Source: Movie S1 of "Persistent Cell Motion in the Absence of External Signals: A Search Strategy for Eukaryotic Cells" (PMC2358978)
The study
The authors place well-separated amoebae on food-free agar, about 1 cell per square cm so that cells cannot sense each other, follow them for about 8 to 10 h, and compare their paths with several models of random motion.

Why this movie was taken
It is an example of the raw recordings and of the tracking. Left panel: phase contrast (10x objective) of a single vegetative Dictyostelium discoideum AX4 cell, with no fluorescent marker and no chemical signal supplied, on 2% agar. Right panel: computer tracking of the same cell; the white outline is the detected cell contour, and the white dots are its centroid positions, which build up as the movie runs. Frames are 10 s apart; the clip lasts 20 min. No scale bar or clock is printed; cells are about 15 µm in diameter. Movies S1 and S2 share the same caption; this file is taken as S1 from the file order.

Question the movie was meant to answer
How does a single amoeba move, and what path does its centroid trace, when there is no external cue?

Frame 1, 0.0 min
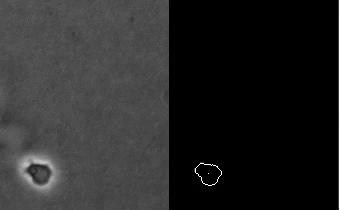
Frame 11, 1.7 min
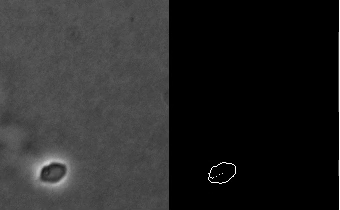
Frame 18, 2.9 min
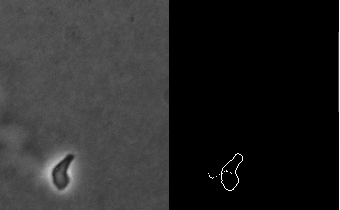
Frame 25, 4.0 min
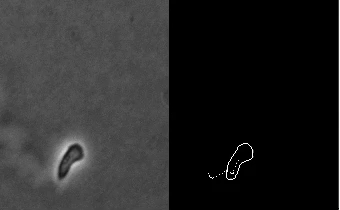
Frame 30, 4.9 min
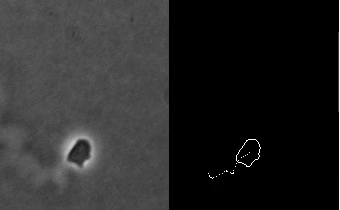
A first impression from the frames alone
The trail has the opposite phase contrast to the cell, which suggests material lost or displaced rather than deposited. Seen: the cell is phase-dark with a bright halo, whereas its trail is paler than the agar and bordered by darker zones, strongest on the concave side of bends (beside the path from about 12 to 20 min, and inside the first bend). In positive phase contrast this pattern is expected if the trail has a shorter optical path than its surroundings and carries an inverted halo. A slime deposit would more simply look dark. Inference: the amoeba may thin the fluid film, imprint the agar, or remove a surface layer as it crawls. It would then change its substrate physically, not only chemically. Focus offset or an unusual refractive-index arrangement could also reverse the contrast.

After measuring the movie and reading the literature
Amoeba's pale trail may be a shallow dent
In both available movies, a lone Dictyostelium amoeba crawling on plain agar leaves a lasting pale trail that is brighter where the cell lingered, with dark edges that look like an optical halo; a slight dent or loss of surface material fits best, but bright slime cannot be ruled out because no height or focus test exists.

What is missing comes first: no height map, focus series, stain or under-buffer control exists, so the cause of this trail is untested.

What is seen is firm. As an amoeba crawls, it leaves the agar changed. Each pixel compared with itself before and after passage becomes about 13-16 grey levels brighter inside the footprint and about 6 darker just outside, against noise of about 0.8. This holds in 2 of 2 cells and in 17 of 17 trail segments. Shifted or mirrored footprints do not reproduce it. Trail from before recording is already present at frame 1 of both movies.

The dark margins need no material piled beside the track. A halo kernel fitted on one movie predicts the other's trail (66-75% of variance) and most of the extra darkness inside bends, where halos overlap. It falls short there by 0.6 and 1.0 levels, so small ridges, or an imperfect kernel, remain possible.

The sign suggests a shorter optical path, but the cell calibrates the sign only partly. Old trail is unchanged over 20 min, which argues against a merely thinned film; fresh trail does fade somewhat in its first minutes, which may be partial recovery or leftover cell halo. The trail is brighter where the cell stayed longer, after control for position and halo (partial r 0.49 and 0.35). Pressing and secreting both predict that. With assumed optics the path is a few nanometres: about 10 nm of relief in air, or about 1 µm for a buffer-filled dent.

The first reader's rule that slime looks dark is too strong: a phase-bright substance interpreted as slime was reported in Myxococcus. Yet that study also supports the groove reading: stable phase-bright trails, including air-surface ones long called slime, matched furrows by profilometry that deepen with traffic. Fabricated furrows also look phase-bright. Dictyostelium sheds membrane trails, so dent and deposit may coexist.

The source paper uses the movies for tracking only. No passage read and none of its nine figures or two supplementary figures shows the trail. No open report of such a track from a single amoeba was found, in a search limited to titles and abstracts.

Verdict: real and repeated in two cells; halo mostly explained; a dent or loss is favoured (about 0.45) over bright deposit (about 0.33), not proven. A height map or stained focus series would decide.

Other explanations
1. Deposited slime or membrane that looks bright (about 0.33). For: brightness grows with dwell; it lasts; Dictyostelium sheds membrane trails and migrasomes; a phase-bright substance interpreted as slime occurs in Myxococcus, though seen only transiently, so 'slime would look dark' is not a safe rule. Against: a thin layer of higher index, or a mound at an air surface, should be dark in the same optics as the cell; a thick, phase-wrapped layer should have dark thin margins inside the footprint, whereas the dark rim lies outside it.
2. Thinned liquid film only (about 0.1). For: early fading. Against: old trail does not refill in 20 min.
3. Focus or lens effect (about 0.1). For: no focus series; both movies may share one set-up. Against: steady focus proxies in S1; same sign and size in both.
4. Residual cell halo, compression or tracking artefact (<0.02). Against: measured far from the cell, persistent, absent on unvisited agar, old trail present at frame 1.
5. Dark flanks as displaced ridges, as an addition to 1 or the dent: not excluded. Observed concave darkening exceeds the cross-movie halo prediction by 0.6 (S1) and 1.0 (S2) levels, which could be ridges or an imperfect linear kernel.

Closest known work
Nearest: PMC4881031 (opened by keyword): Myxococcus phase-bright trails on gelled medium, also at the air surface, are furrows by optical profilometry, deeper with traffic, earlier taken for slime. Same: bright stable trail, dose with traffic or dwell, slime-versus-furrow question. Differs: bacteria, collective, height measured.
PMC5253354 (opened by keyword): micro-fabricated 1 µm furrows look phase-bright; P. aeruginosa forges furrows.
PMC12887596 (opened by keyword): Dictyostelium leaves GFP-CpnE-labelled trails, retraction fibres and migrasomes; thin fluorescent deposits, on glass or under agar.
PMC8257581 (opened by keyword): animal cells leave long-lived physicochemical footprints that steer them.
PMC9197732 (opened by keyword): Dictyostelium adhesion review; matched passages report no substrate trail.
Left as new: a cell-wide, persistent, dwell-graded phase-bright trail from single Dictyostelium amoebae on agar (2 cells). The search covers titles and abstracts of open papers only.

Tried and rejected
Early segmentations were poor (undersized cells; missing cells); their footprint numbers are not used. The fresh-protrusion polarity test returned no pixels and narrow parts are not a thin-layer calibration. Raw dwell correlations (0.69, 0.61) are confounded by depth and halo; they fall to 0.49 and 0.35 after control. In-sample halo fits are superseded by cross-movie prediction, which under-predicts concave darkening. That dark margins prove displaced material: rejected as unnecessary, not as impossible. Early fading is reported but depends on the exclusion zone. Searches exhausted.

